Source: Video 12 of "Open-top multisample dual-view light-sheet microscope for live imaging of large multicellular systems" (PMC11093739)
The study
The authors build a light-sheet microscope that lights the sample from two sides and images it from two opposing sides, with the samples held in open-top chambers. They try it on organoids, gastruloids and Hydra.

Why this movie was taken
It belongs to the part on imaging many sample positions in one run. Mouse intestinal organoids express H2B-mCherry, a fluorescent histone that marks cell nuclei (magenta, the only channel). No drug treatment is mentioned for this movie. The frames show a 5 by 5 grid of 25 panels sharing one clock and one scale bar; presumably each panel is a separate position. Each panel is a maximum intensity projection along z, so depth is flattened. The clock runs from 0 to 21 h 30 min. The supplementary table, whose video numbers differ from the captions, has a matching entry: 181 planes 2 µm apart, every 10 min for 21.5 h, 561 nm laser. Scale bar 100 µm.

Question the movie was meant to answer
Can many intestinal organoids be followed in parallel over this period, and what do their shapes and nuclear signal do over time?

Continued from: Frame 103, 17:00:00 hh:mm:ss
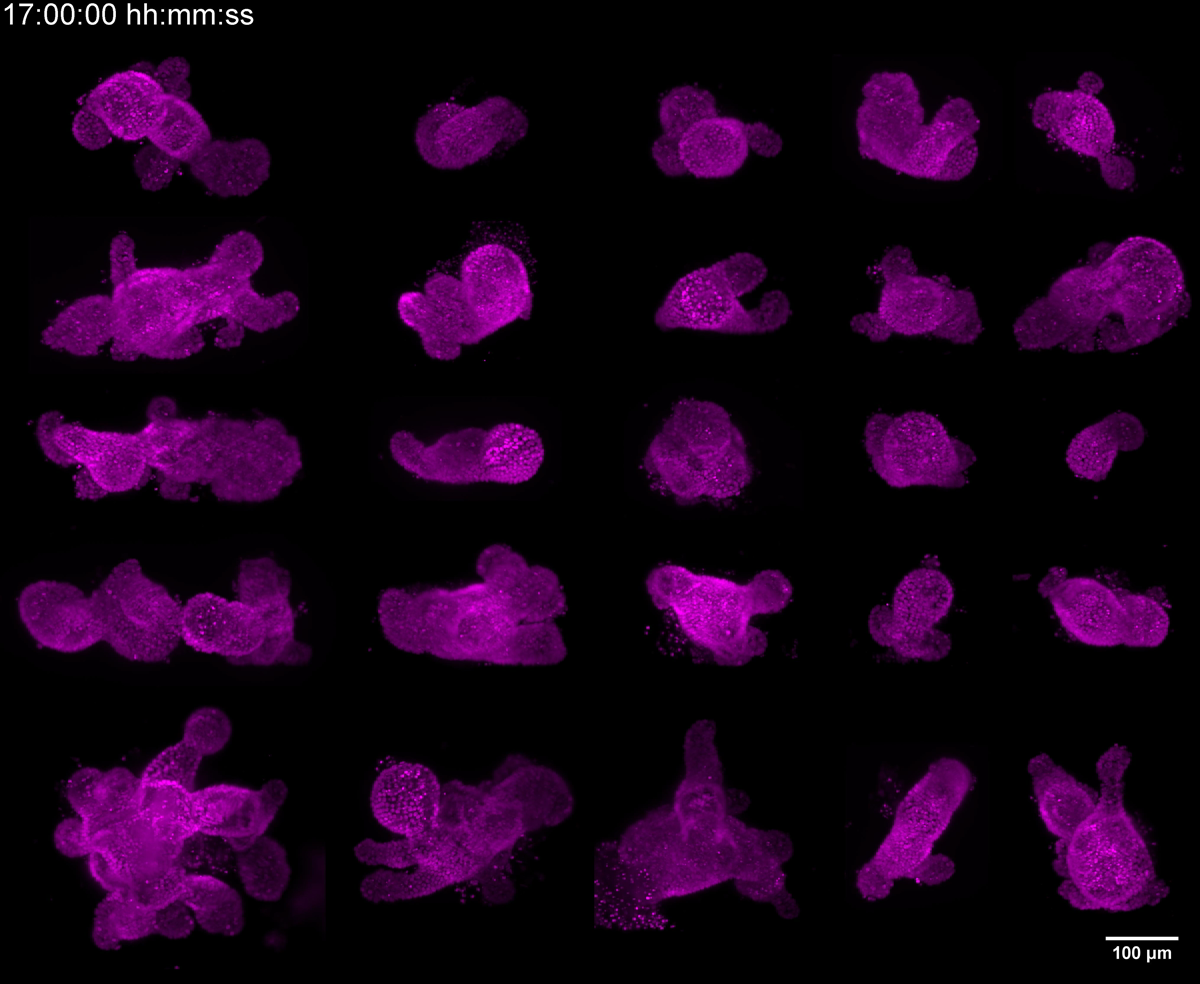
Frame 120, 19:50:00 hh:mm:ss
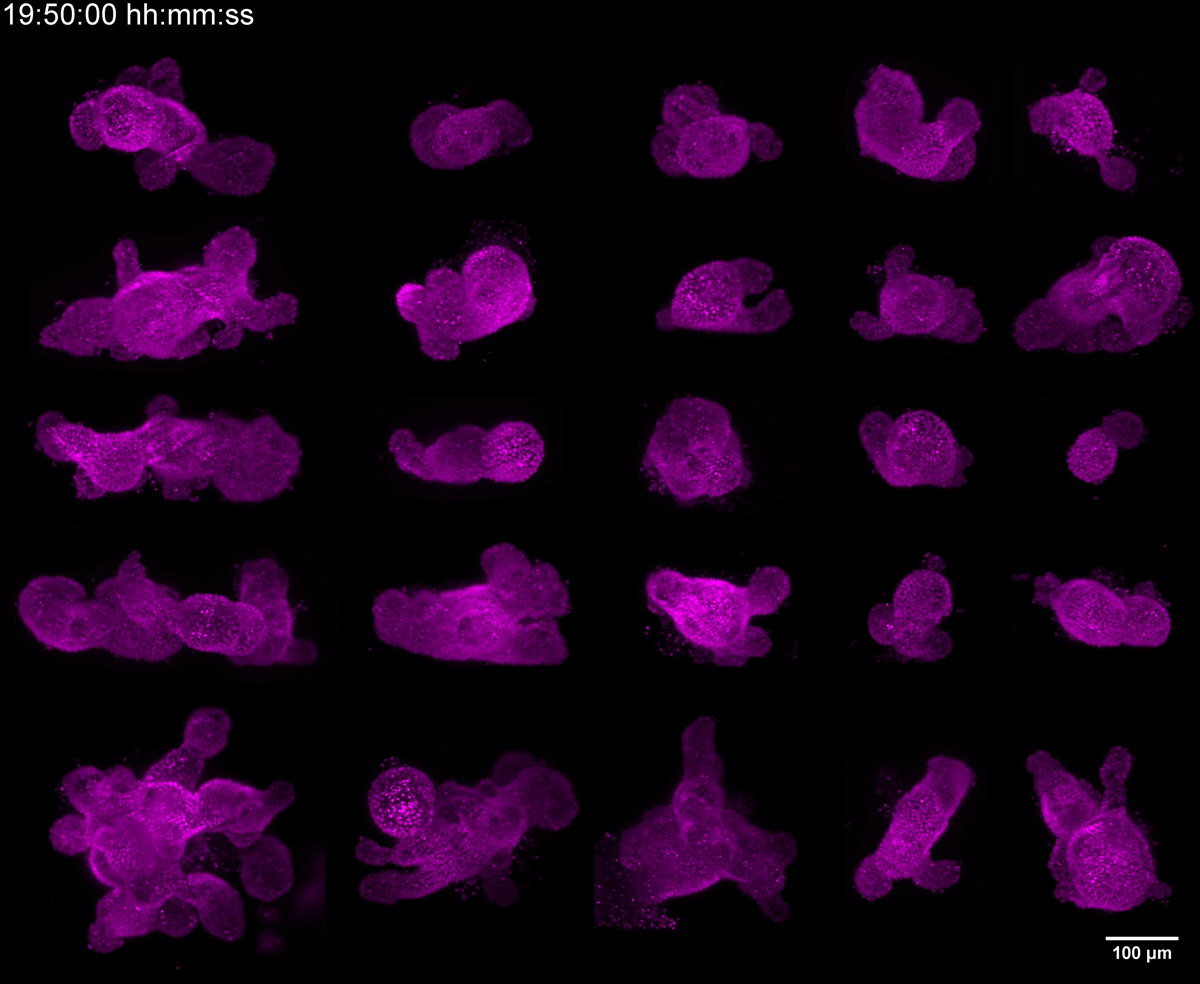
The organoids keep sorting themselves into round domes and narrow-necked buds, with each dome still following its own cycle of tightening and relaxing. The fourth row's compact dome lengthens again into an oval beside a small lobe, so its contraction was reversible rather than permanent shaping. Meanwhile, the second row's third organoid and the bottom row's last one round up, and the large second-row cyst regains folds near its neck late in the interval. Local shifts of lumen fluid and wall tension would explain these opposite changes, though turning could add to them.

The third row's small two-part organoid deepens its waist, and its neighbour sets a bud apart from its body, both consistent with crypt-neck contraction. The round dome beside the finger-like buds narrows to about 93 µm near 18:10 and widens to about 105 µm by 19:20, in step with its earlier two-hour cycle. Its central nuclei then stand out brightly with darker gaps, yet their number per area falls little, so stretching or modest cell loss is possible but unproven. It has not ruptured. The failed dome's scattered nuclei thin further, and its buds survive.

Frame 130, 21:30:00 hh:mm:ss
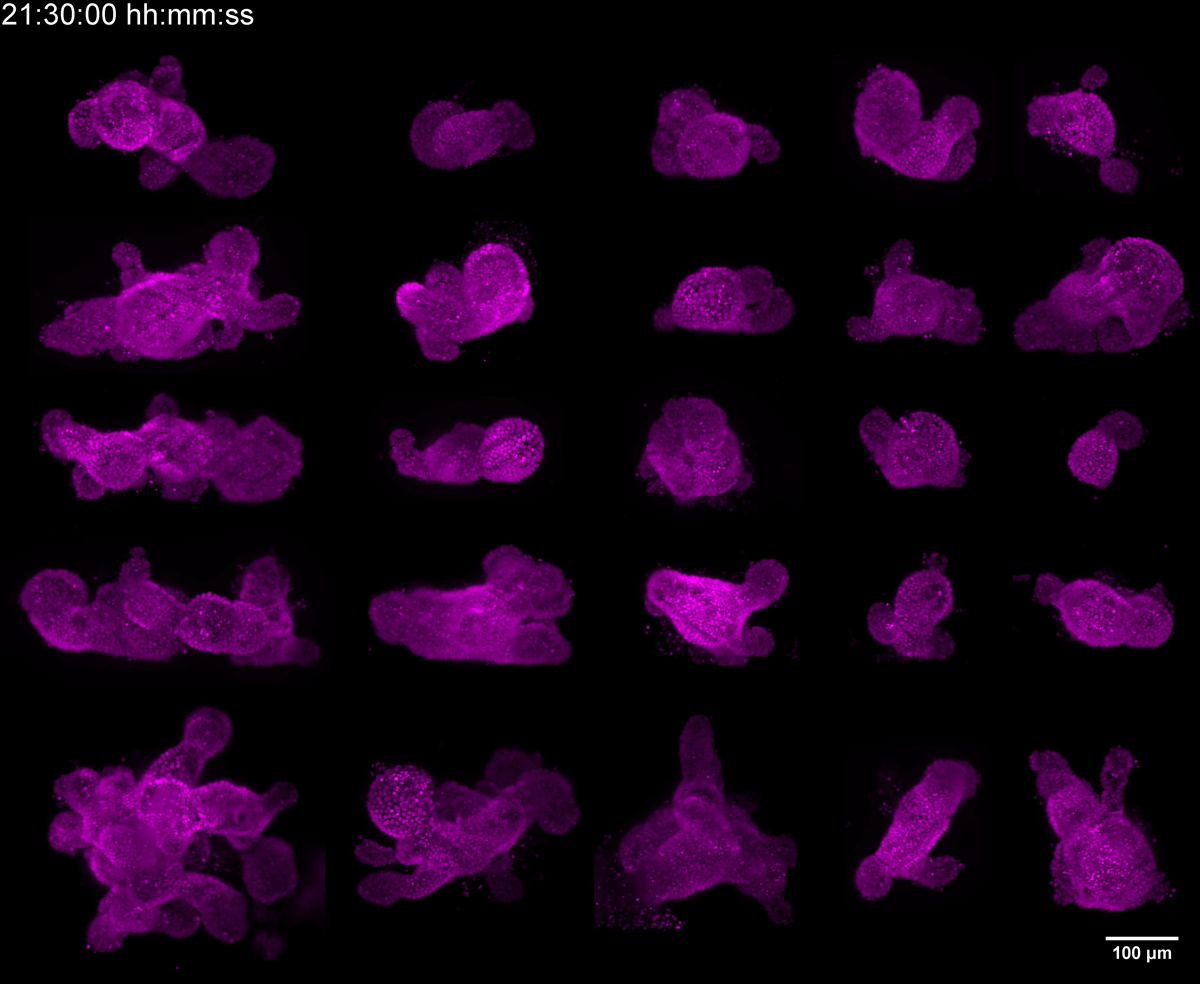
Several presumed villus-like domes lose their taut, rounded form as the recording ends, probably through lost lumen fluid or tighter walls. The last bottom-row organoid and the third row's small two-part one taper, while seams open across the third row's bright dome. The dome beside the finger-like buds does not shrink: it stays near 100 µm across, although its flank facing the next lobe flattens and becomes uneven after 21:00. The few loose nuclei on its outer edge were already there, so fresh shedding is not evident and it is not clearly failing like its neighbour.

Conversely, a creased segment of the third row's first organoid rounds out within the last half hour, and the large second-row cyst loses its neck folds, so these shape changes remain local and reversible. In the second row's third organoid, the gap between dome and bud closes in projection, by bending or turning.

Most buds persist. Over 21.5 hours every organoid ends with a larger projected area than it began, typically by about a fifth, and many carry buds that were absent or barely visible at the start. So the domes fluctuate, and one fails, while growth and the broader crypt-like pattern continue.

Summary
Mouse intestinal organoids are closed epithelial sheets around a lumen. In other work, dividing crypts supply cells to a villus-like region, which sheds them. H2B-mCherry shows only nuclei, so domain identities here are inferred. At 00:00 many organoids pair a bright, probably villus-like dome with dimmer, crypt-like buds, and several carry loose, probably dead nuclei. All 25 then enlarge in projection, by a median of about 22% (range 3-69%) at 21:30, and many gain or extend buds, such as the side bud on the bottom row's straight tube and the slender bud in the second row's first organoid. On top of this growth, domes round, taper and crease independently over tens of minutes to hours. Examples are the debris-capped organoid (rounding by 05:40), the large second-row cyst (creased by 08:30, folds softer at 14:10) and the fourth row's first organoid (compact by 17:00, oval at 19:50). Shifts between lumen pressure and wall tension probably drive this, though rotation could contribute. One large bottom-row dome tapers and recovers early, becomes ragged from about 10:10 and has scattered its nuclei by 11:20; its body reorganises while its buds survive. Bud necks elsewhere sharpen, and the top row's last organoid holds one bud on a thin stalk by 11:20.

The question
The movie answers the first half clearly: all 25 positions remain followable from 00:00 to 21:30, although the failing bottom-row dome partly leaves its imaged area. The second half is answered partly. Shapes clearly change: organoids grow, buds form or become more distinct, domes fluctuate and one fails. Nuclear signal also changes: mean brightness within an organoid falls by a median of about 37%, but its summed signal by only about 19%, because the area grows. Bleaching, histone dilution by division, cell loss and changed depth could all contribute, and clipped nuclei at the start make these falls minimum estimates. Flattened depth leaves volumes, leaks and some apparent rounding unresolved, and single divisions or deaths cannot be followed here. In the same study's prostaglandin- and forskolin-treated organoids, parts of the epithelium visibly balloon within about an hour; most dome changes here are much smaller.

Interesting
1. The failed dome scatters its nuclei while its buds survive. Budded crypts are known to resist lumen inflation (PMC11999871), and the body may reseal after rupture. I am confident that the scattering is local, but not that rupture caused it. A membrane marker, a lumen dye and a caspase reporter at shorter intervals would test this.

2. The dome beside the finger-like buds changes shape rhythmically: after about 05:00 its fitted diameter swings between roughly 93 and 105 µm about every two hours, with narrow states near 05:40, 08:00, 10:00, 12:00, 13:50, 15:50, 18:10 and 20:20. Fluid filling and leaking, or actomyosin contraction, could pace this. The dome also shifts from side to side, its ellipse area does not follow the two-hour rhythm, and motions sampled in other organoids do not follow it, so rocking on its neck is a real alternative. Confidence in the rhythm is high, in its cause low; lumen volume from the z-stacks and myosin or chloride-channel inhibition would test it.

3. A corner of the debris-capped organoid brightens by 05:40, grows into a lobe by 11:20 and stays bright at 21:30, while most signal falls. Cells could be crowding, accumulating histone or turning toward the detector; confidence is low. Depth-corrected intensity per nucleus, then staining for Lgr5, lysozyme and differentiation markers, would help separate these.

